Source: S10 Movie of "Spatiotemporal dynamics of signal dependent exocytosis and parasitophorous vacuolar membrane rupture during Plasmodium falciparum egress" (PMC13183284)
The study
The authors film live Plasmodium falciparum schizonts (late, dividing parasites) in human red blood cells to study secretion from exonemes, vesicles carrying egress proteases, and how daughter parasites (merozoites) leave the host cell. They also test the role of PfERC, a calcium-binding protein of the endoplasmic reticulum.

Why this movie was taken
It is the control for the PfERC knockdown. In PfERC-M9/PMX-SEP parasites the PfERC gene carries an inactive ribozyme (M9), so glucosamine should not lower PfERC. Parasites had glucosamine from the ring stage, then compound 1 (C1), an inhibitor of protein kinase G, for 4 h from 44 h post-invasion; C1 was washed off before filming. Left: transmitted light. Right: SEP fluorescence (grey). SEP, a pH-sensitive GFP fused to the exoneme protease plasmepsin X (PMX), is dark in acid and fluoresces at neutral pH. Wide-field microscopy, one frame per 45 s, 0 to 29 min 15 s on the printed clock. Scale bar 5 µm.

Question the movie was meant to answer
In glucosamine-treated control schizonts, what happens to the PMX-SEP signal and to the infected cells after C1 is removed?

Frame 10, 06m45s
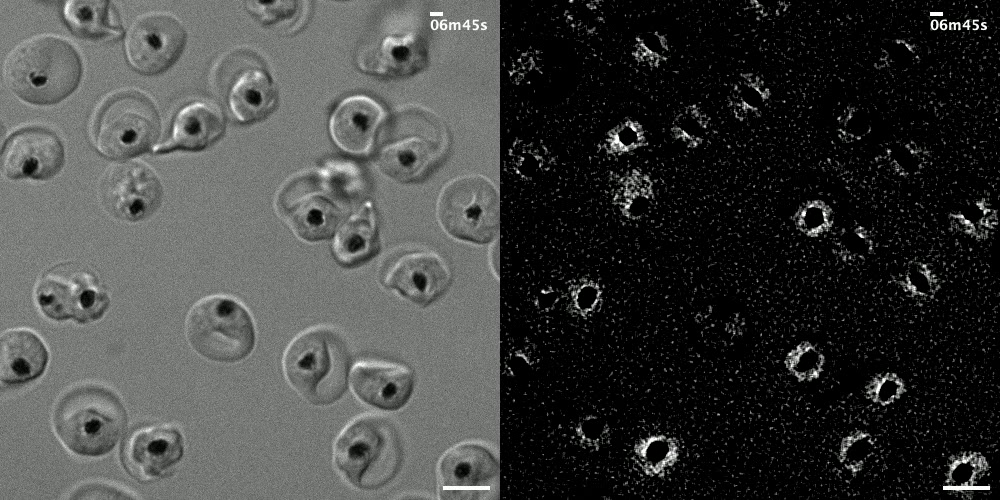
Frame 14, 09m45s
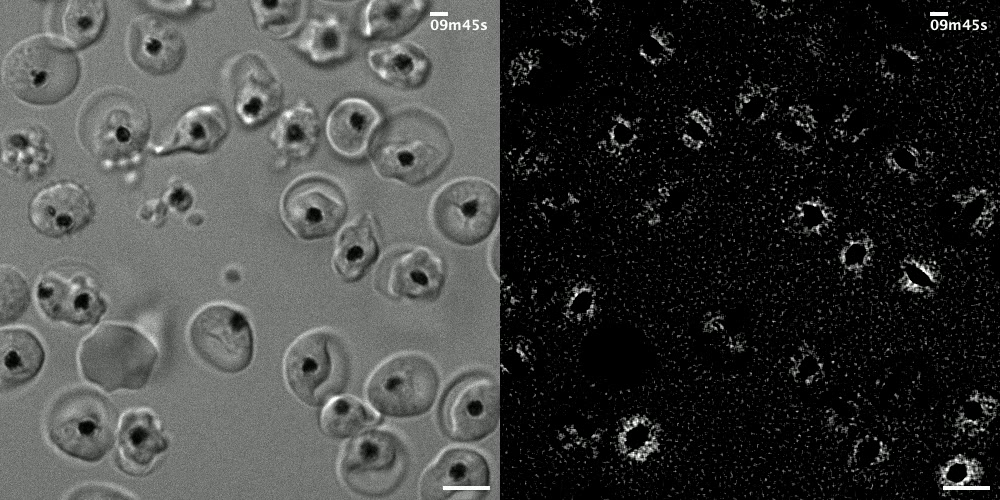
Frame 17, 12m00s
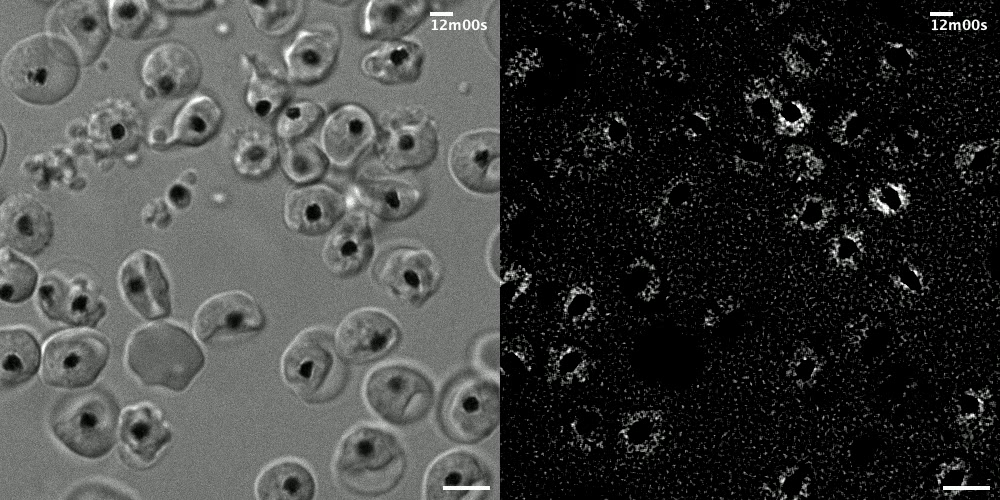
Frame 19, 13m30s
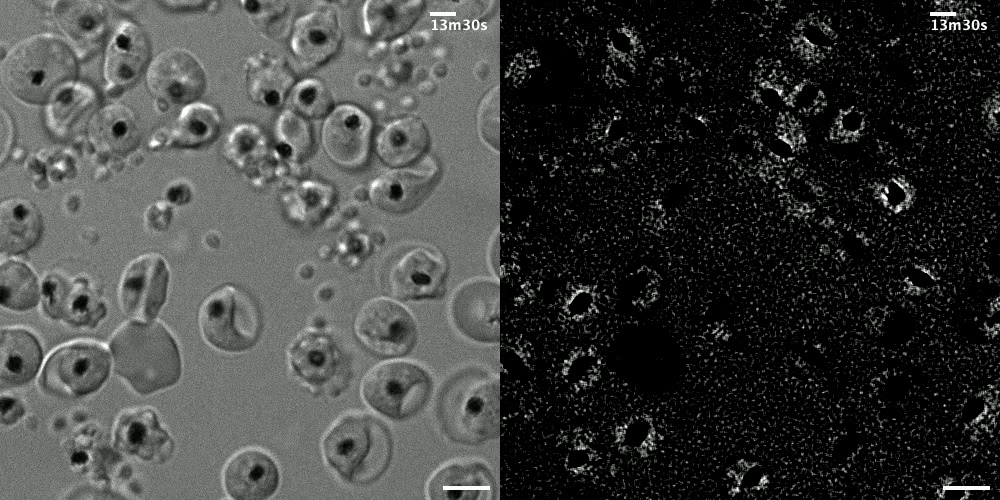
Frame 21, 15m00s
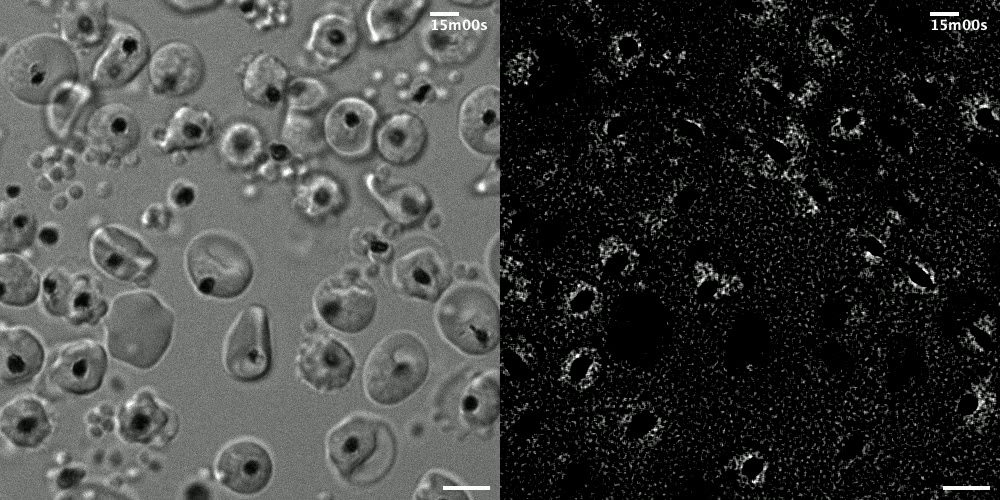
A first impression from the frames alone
PMX-SEP collapses in one 45 s step while the host is still closed, and the wait until release varies from about 4 to 15 minutes. Seen: ring signal drops sharply between consecutive frames in closed hosts (05m15s, 05m15s, 06m00s, 06m45s, 09m00s), and these cells open at 09m00s, 13m30s, 09m45s, 12m45s and about 24m00s. Pigment stays dark, so focus alone is unlikely. Known: from other work cited in the notes, a fall in a vacuolar reporter marks vacuole rupture a few minutes before release. Inference: the roughly fourfold spread suggests either that the step from vacuole opening to host rupture is not a fixed clock, or that the collapse marks two different events (leak and rupture). An inner edge persisted in several cells, which favours a leaky stage before full breakdown.

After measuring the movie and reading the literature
Malaria vacuole reporter drops suddenly before host opens
In at least eight parasite-filled red blood cells in this movie, the glowing egress enzyme lost about half to three quarters of its signal within one 45-second frame while the host was still closed; in the six with a clearly timed release the cell opened 4 to 10 minutes later, probably because the inner vacuole had broken, which this movie cannot show directly.

Malaria parasites leaving a red blood cell break two membranes, first the vacuole around them and then the host cell. The first reader saw the plasmepsin X reporter fall suddenly in closed hosts, with a variable wait before release.

What the movie cannot test comes first: it has no vacuole-membrane marker and no z-stack, so the cause of the fall is inferred.

The fall itself is seen. Nine cells, the five named and four more, drop between consecutive frames; eight keep 26-46% of their signal and one falls to background. Two other cells fall over two or three frames and one falls twice. Pigment and transmitted-light sharpness hold. Several cells share frame 8 or frame 11, but others rise slightly in frame 11, so bleaching or display scaling is not enough; local focus or tilt is not excluded.

The wait varies. Six cells with clean timing took 3.75 to 9.75 minutes, mean 6.75. Longer waits (about 15, 15 and 21 minutes) come from cells that turned, lay at the edge or fell gradually, and three were not released by frame 36. The first reader's range is therefore seen, but its long end is poorly timed, and dropping it would bias the wait short.

The paper's dual-label movies test the cause. In one of five cells the result is clean: reporter halves as the EXP2 ring opens, with little EXP2 loss, five minutes before release. In another both channels halve together, which focus could also do. In a third the fall depends on how the region is drawn. The fourth is weak and the fifth unclear. Vacuole rupture is still the best account, about 65%, because the mean wait is close to the paper's rupture-to-egress time and a soluble vacuole reporter is known to fall sharply at rupture (PMC11731718). A separate leaky stage is neither needed nor excluded.

The variable wait is already in Fig 3C. Fig 7, which shows this experiment, gives stills and integrated values only, and S5 Fig is too coarse to show the step. What remains new is modest: the paper's own reporter falls stepwise in single cells, although the authors report no reproducible intensity change.

A regrowing pool after the fall appears in some cells but not in four of the six cleanly timed ones here, so I give it 0.15.

Observation confirmed; interpretation partly supported; a new cargo for a known event.

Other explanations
(1) Focus or tilt, about 20% as main cause: fits S3 bottom, #24 and perhaps #3; against it, DIC sharpness holds, falls are lasting, and S2 first cell loses SEP without matching EXP2 loss. (2) Leak (poration) before visible rupture, about 10%: S3 bottom falls before a gap is clear; S2 first cell shows both in the same frame or next. Not separable here. (3) Re-acidification or cleavage of SEP, under 5%: untested. (4) Bleaching or display scaling: excluded as sole cause, since other cells rise in the same frames. (5) Two event classes giving short and long waits: not excluded; long-wait cells (#4, #22, #24, and unreleased #3, #16, #20) exist but are the worst timed, and no bimodality can be claimed.

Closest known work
PMC11731718 (opened, passages): PVM rupture is the first breach in EXP2-mNeonGreen and coincides with a sharp fall of a soluble vacuole reporter (mRuby3) that dilutes into host cytoplasm; rupture to release 369 +/- 27 s; remaining signal is lost at release. Same: sharp fall minutes before release. Different: an inert secreted reporter there, the egress protease PMX-SEP here. PMC13183284 (source, opened). PMC10325081, PMC3564835, PMC5612957 seen only in search lists, not opened. Left as new: that PMX-SEP itself falls stepwise in single cells, against the source's statement of no reproducible intensity change.

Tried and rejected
A first draft counted S3 bottom and S3 middle as clear support; rejected, because EXP2 halves with SEP in one and the two discs disagree in the other. The idea that a residue always stays until host rupture: rejected, it fades early in #4, #8, #9 and #13. Pigment tracking in S3 bottom locked on the wrong object; first S3 script failed. Jumping tracks (#15, late #19, #32) and falls at release (#12 at frame 19) not counted. S11 has several falls (tracks 34, 45, 51) not checked for release or lysis, so absence in the knockdown is not claimed. S1 fixed-pixel traces partly sample image edges and EXP2; not used as a control.

